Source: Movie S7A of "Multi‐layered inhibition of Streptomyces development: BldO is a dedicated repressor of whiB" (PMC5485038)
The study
The authors work with the filamentous bacterium Streptomyces venezuelae, which can complete its spore-to-spore life cycle in liquid medium. They alter developmental regulator genes and follow growth of the strains by live imaging in a microfluidic plate.

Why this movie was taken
It tests a wild-type strain carrying extra whiA, a developmental transcription factor gene, expressed constitutively from the ermE* promoter. Spores were loaded and supplied with flowing nutrient broth (DNB) at 30°C, with about 2 h of equilibration before imaging. This is a single-panel DIC (transmitted light, grey) view with a 100x objective. The strain also carries FtsZ-YPet, a fluorescent cell division protein, but that channel is in a separate movie. Images were taken hourly for the first 8 h, then every 20 min. The clock at bottom left (h:min) runs from 00:00 to 20:00. No scale bar is shown.

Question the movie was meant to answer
How does this strain grow and develop over time, and does constitutive whiA expression affect the timing or extent of development?

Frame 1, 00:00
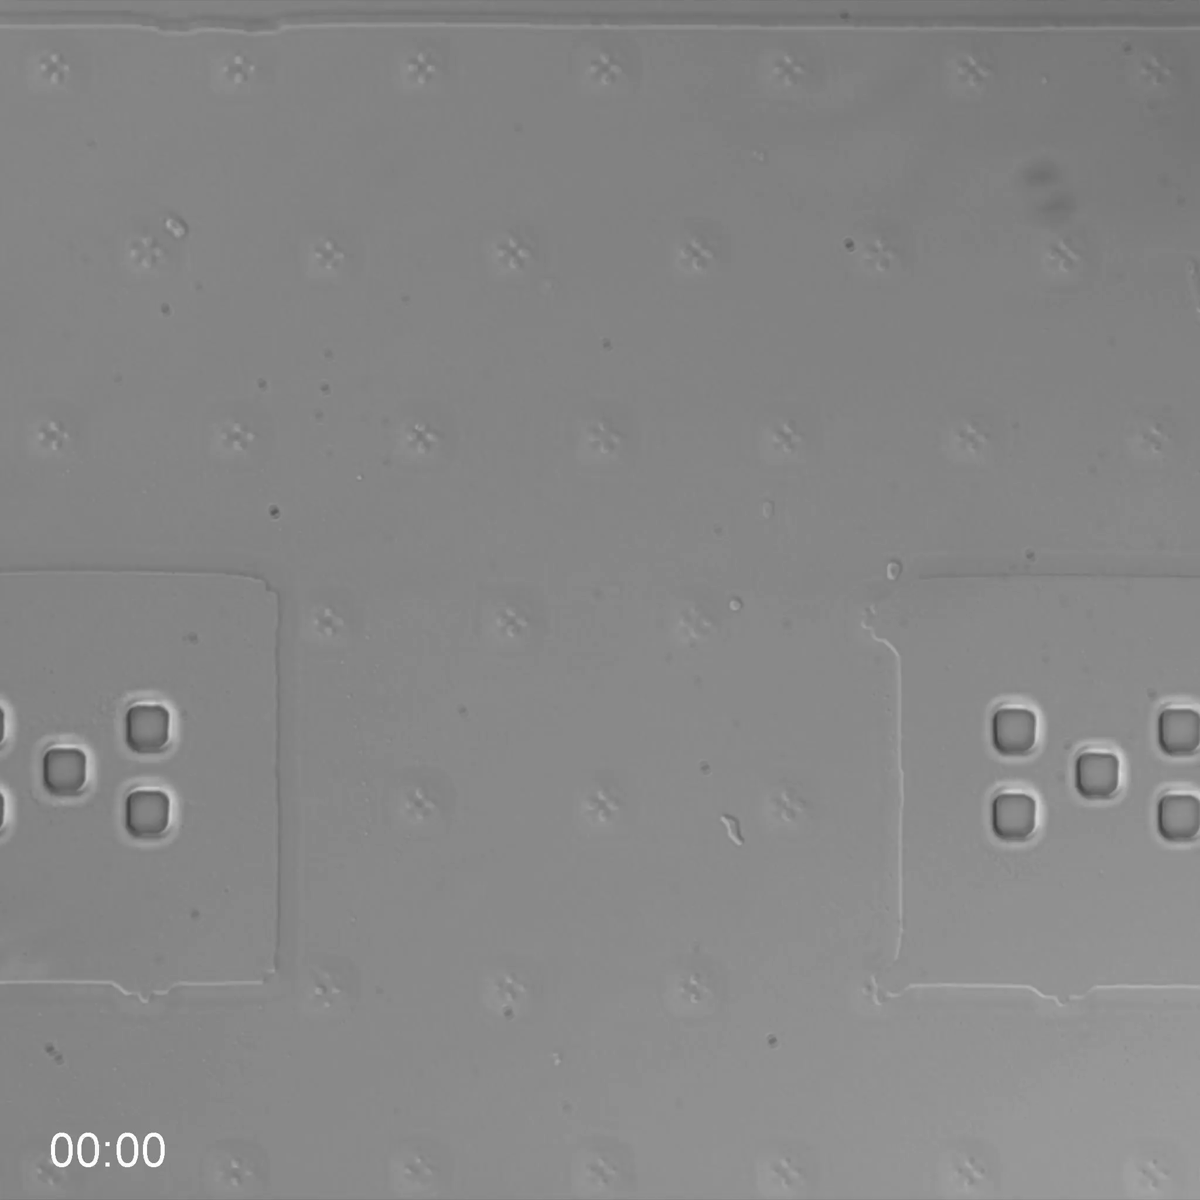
Streptomyces venezuelae grows as branching filaments rather than dividing rod cells. A dormant spore normally rehydrates, swells and sends out one or two germ tubes, which extend at their tips, where DivIVA-based polarisomes direct wall synthesis, and then branch into a mycelium. In liquid, hyphae later stop growing, and FtsZ assembles ladders of rings whose septa divide each filament into a chain of spores. WhiA, acting with its partner WhiB, is known to switch on ftsZ and other genes for this transition. Supplying whiA constitutively asks whether WhiA alone limits the timing: if so, hyphae should stop growing and sporulate early; if WhiB or another input is limiting, the schedule should stay near normal. This movie has no wild-type control panel.

For now the system is at or just before germination. The chamber is nearly empty, with a few scattered small rounded or oval bodies, probably swollen spores, and one short, bent body between the chamber pads that may be an early germling. The tiny dark specks could be spores or debris; only growth will tell. No branched hypha or spore chain is visible, so despite about 2 h of equilibration in medium, no mycelium has formed. The regular crosses and square pillars belong to the plate.

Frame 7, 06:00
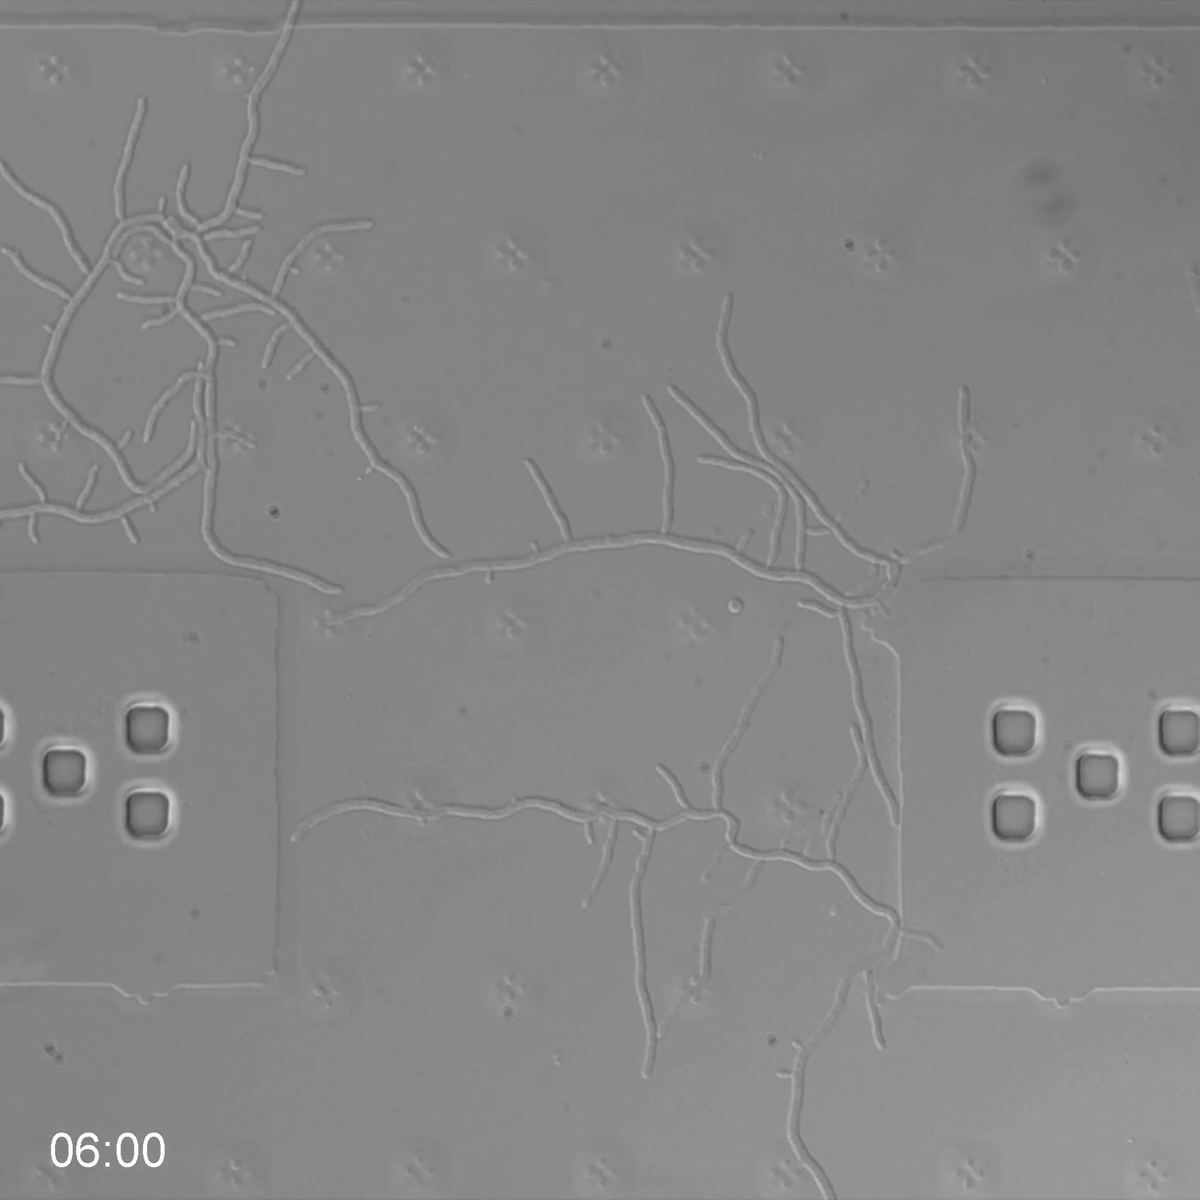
The strain is in vigorous vegetative growth: three founders in view have germinated and built branching mycelia. The bent body was indeed a germling and elongated from both ends. The upper spore had two germ tubes by 01:00 and three by 02:00, and the spore at the pad corner was sprouting by 01:00 and had a clear germ tube by 02:00. Germination was therefore essentially over within the first two hours of imaging. The leading tips sped up, with one advancing more than twice as far in the last hour as between 02:00 and 03:00. This probably reflects a growing length of hypha feeding each tip. From about 04:00 side branches multiplied behind the tips, as expected if new DivIVA foci form along the lateral walls, so total growth accelerates through both tip speed and tip number. Another hypha grew in from outside the field.

One round body never germinated, and the dark specks stayed inert, so they are probably debris or dead spores.

No hypha shows spore-like constrictions. Constitutive whiA therefore has not blocked growth or forced sporulation by 06:00, which fits a requirement for another input such as WhiB.

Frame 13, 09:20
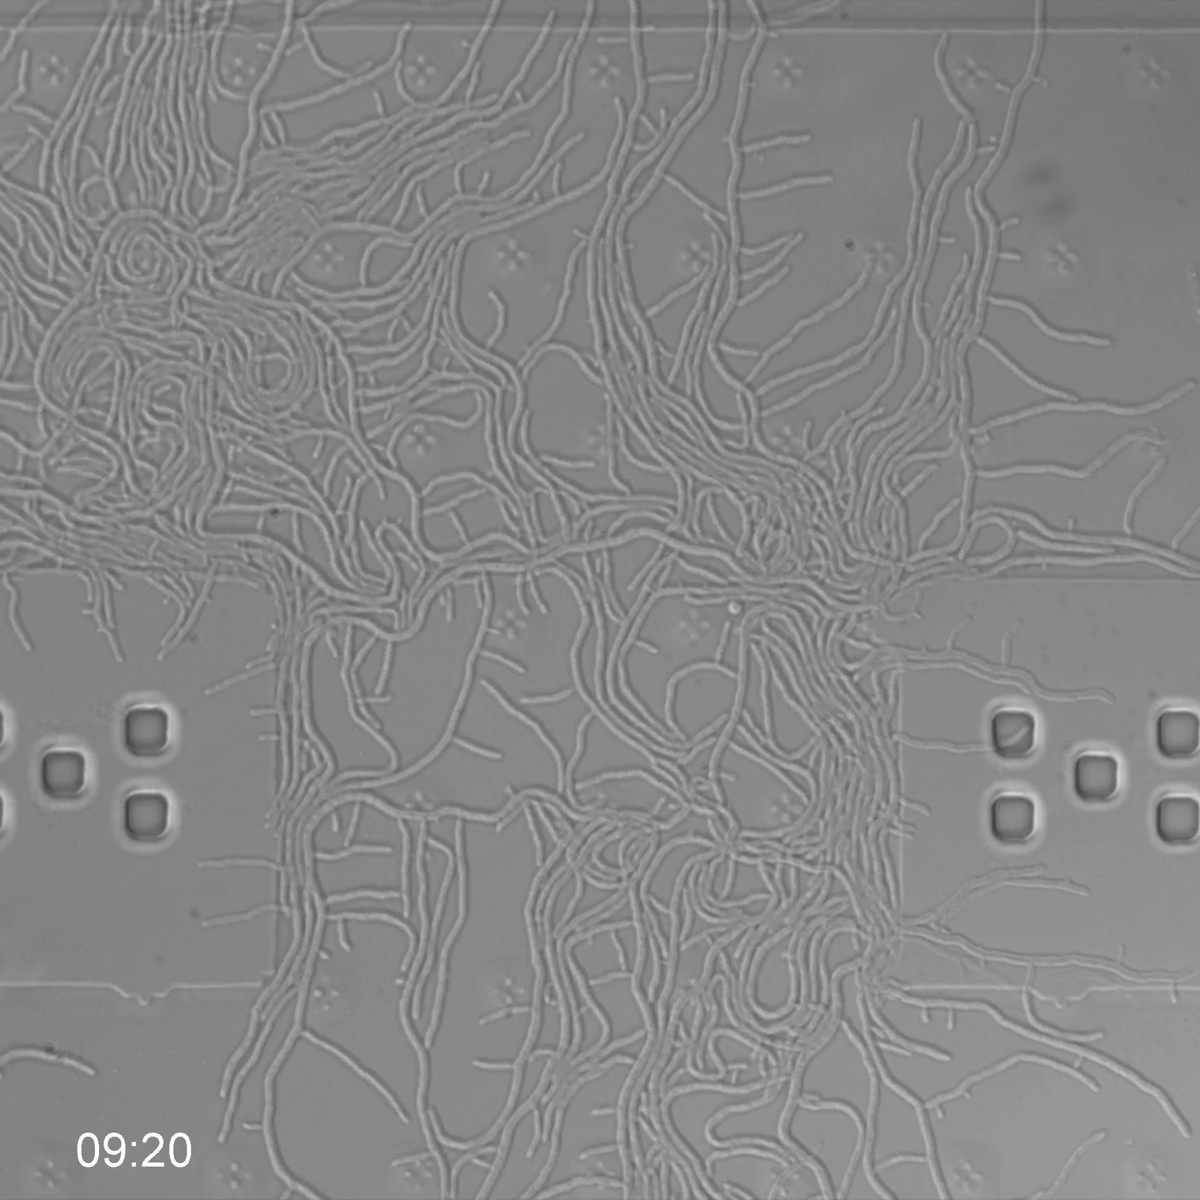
The mycelium is still in exponential vegetative growth, now expanding mostly through the number of growing tips. Between 06:00 and 08:00 the separate founders merge into one network. By 09:20 short new branches line many hyphae, as expected if each new lateral DivIVA focus founds another tip.

Crowding now shapes the colony. Hyphae run side by side in bundles and coil into whorls around the oldest centres, probably because tips that meet a neighbour or wall are deflected along it. Where two founders met, a nearly straight hypha at 07:00 has a hairpin bend by 08:00, suggesting buckling as growth pushes against confined neighbours. Hyphae first follow the pad edges, then increasingly enter the area over the pads, where they look thinner and fainter, probably squeezed in a shallower space.

The round body remains ungerminated. No spore-like constrictions or halt in growth are visible, so extra whiA has still not forced early sporulation, though DIC would not reveal early FtsZ ladders.

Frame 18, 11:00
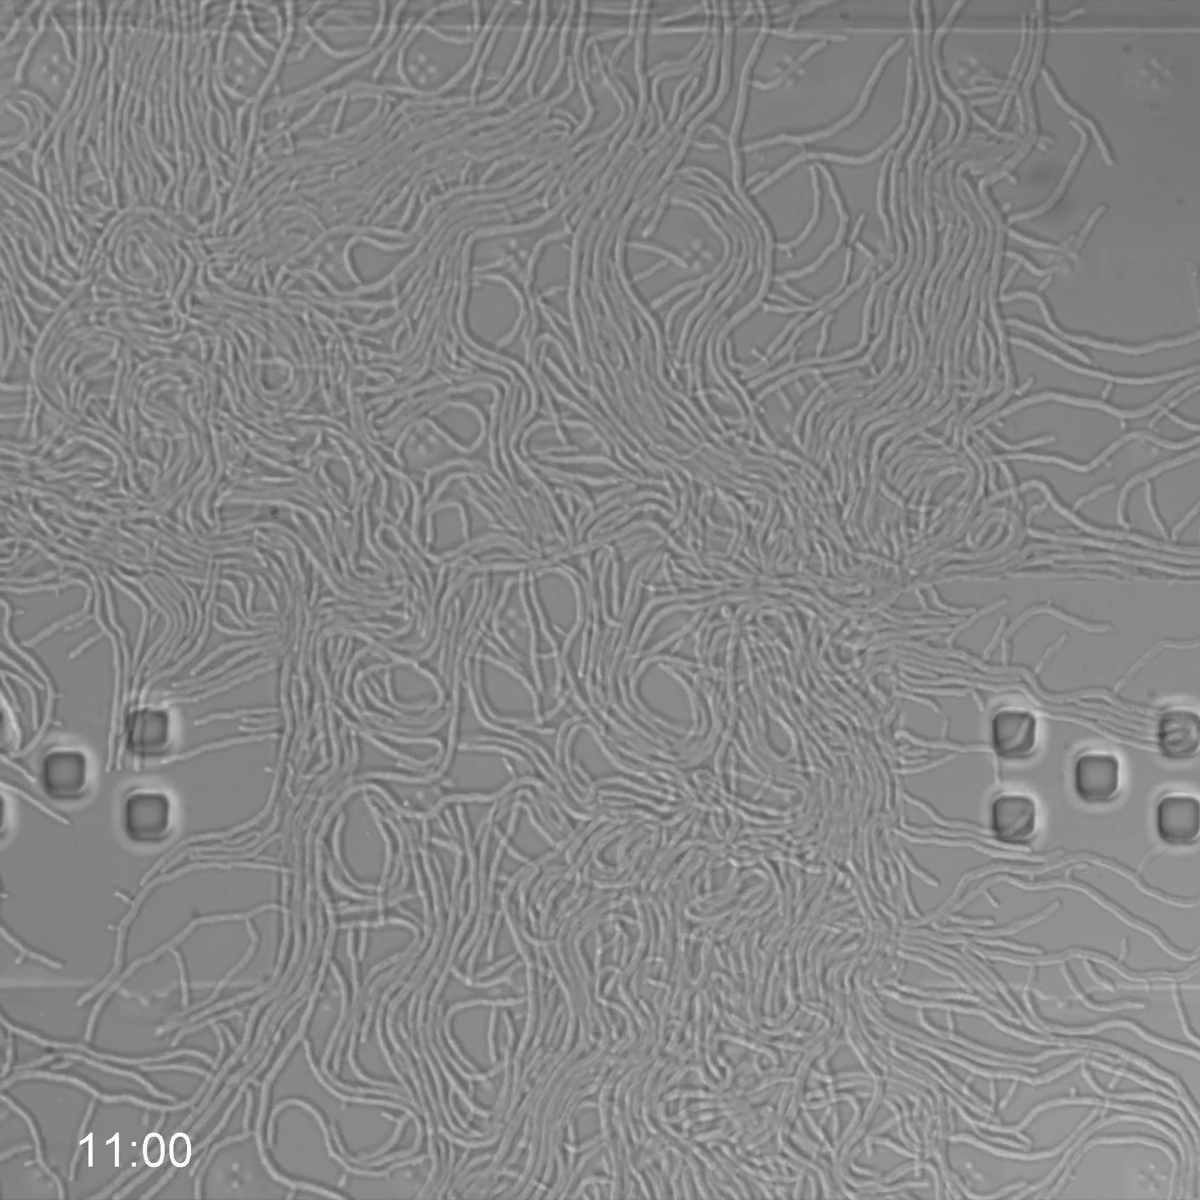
The mycelium is still growing vegetatively in most places, but now mainly by filling space inside its own network. Branches that crossed open gaps at 09:20 reach the far side within 20-40 minutes, then bend along the hyphae they meet. By 11:00 many gaps have become rounded pockets lined by curved filaments, and bundles have thickened as newer hyphae pack alongside older ones. In the densest regions hyphae also cross over one another, so growth is probably being forced into a second layer. Hyphae at the margins keep extending over both pads and around the pillars.

A few hyphae have nevertheless begun to prepare for sporulation. In the FtsZ-YPet channel of this same field, which is a separate movie, most hyphae carry only the scattered single rings expected of vegetative cross-walls. From about 10:40, however, closely spaced rings line a hypha bordering the empty corner, and by 11:00 its neighbours. Branches arising from these hyphae still lengthen, so local tip growth has not yet stopped when the first ladders assemble.

DIC shows no regular spore-like constrictions yet, as expected if septa form well after the rings. The pad edges have blurred, suggesting a focus shift, so the grainy texture of the dense areas should not be read as septation. The first ladders come roughly 10 h after germination, so extra whiA has not cut vegetative growth short.

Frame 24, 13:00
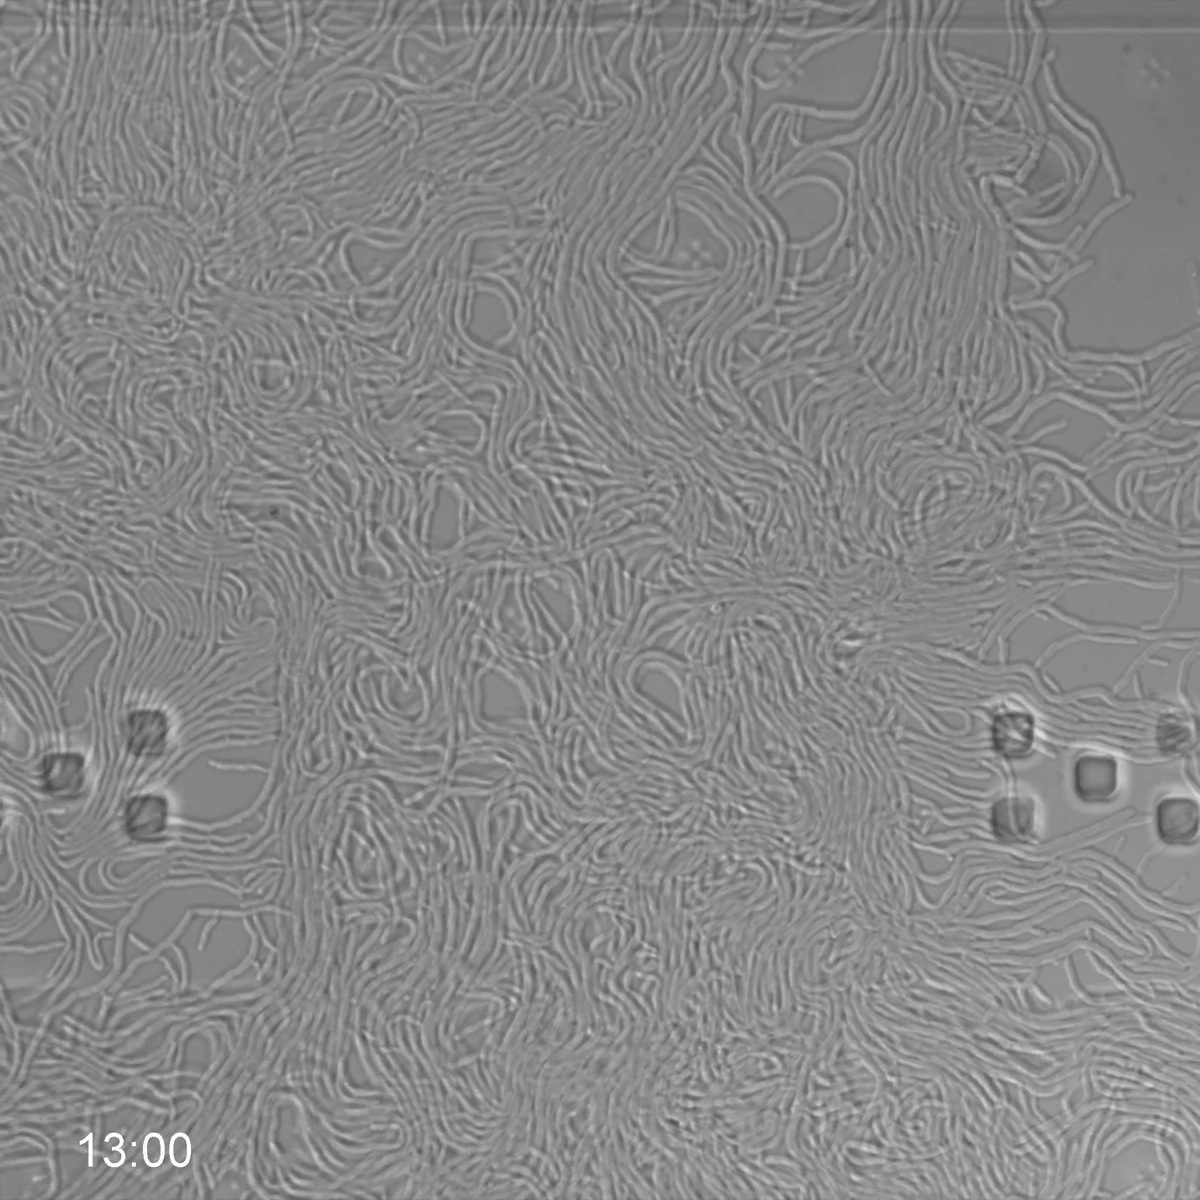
The mycelium is close to filling its space, and some of it has now committed to sporulation. Over the left pad, growth is still vegetative: parallel hyphae stream between the pillars by about 12:00, apparently also squeeze past them through the narrow gap above or below, and then fan out and curl back by 13:00. Most pockets in the central network have narrowed or closed.

Hyphae facing the empty corner barely advance after about 12:00, although they have room. The FtsZ-YPet channel of this field explains why: by 11:40-12:00 ladders of regularly spaced rings run along those border hyphae, and by 13:00 the rings are brighter. Growth arrest and ladder assembly therefore go together there, as expected when hyphae switch to sporulation. Ladders also appear in hyphae beside the upper gaps, along the edge of the right pad and in coiled, crowded patches deeper in the mycelium, so commitment is not confined to open borders. The sparse loop over the left pad, which gains only short branches, has no ladders at this stage, so its slowness has another cause.

A bright, disordered knot beside the right pad corner has no ladder and is probably crowded hyphae buckling out of plane. By contrast, a thick hypha at the empty corner has become notched by 13:00 where its rings are densest, probably the first visible septation. No complete spore chain is seen yet.

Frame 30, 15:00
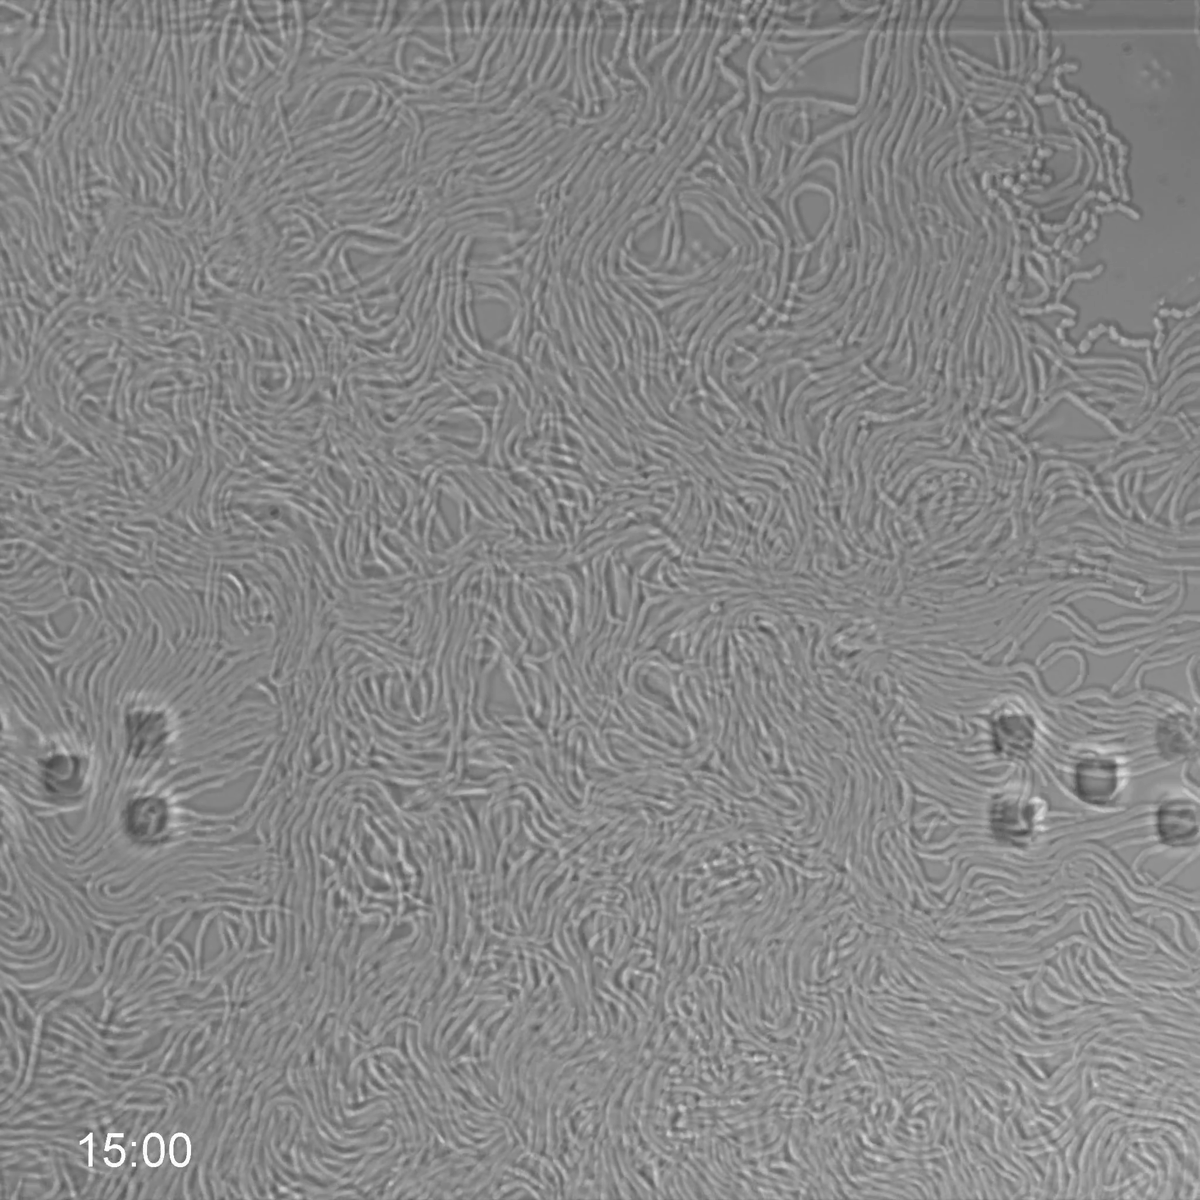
The mycelium has begun to sporulate locally. The hyphae bordering the empty corner have turned from smooth filaments into kinked chains of regular beads. The first one separated into short bodies by 13:20, its neighbours kinked between 13:40 and 14:00, and most of the border was beaded by 14:40. Other hyphae followed beside the upper gaps by about 14:20 and along the upper edge of the right pad at 14:40-15:00. In each of these places FtsZ-YPet ladders stood in the same hyphae roughly two to three hours earlier, so septa formed at those rings probably cut the filaments into prespores, which round up and loosen at their junctions. Lysis seems less likely because the beads are intact and similar in size.

Most of the mycelium is still smooth. Over the left pad, hyphae kept growing and filled most of the sparse loop by about 14:00, so its earlier slowness was not lasting arrest.

All hyphae presumably carry the same whiA construct, so the patchiness suggests that another input, such as WhiB or local conditions, sets when each one commits. The timing does not look early: in the separate wild-type movie, ladders arise about 9 h after the first germ tubes, against about 10 h here.

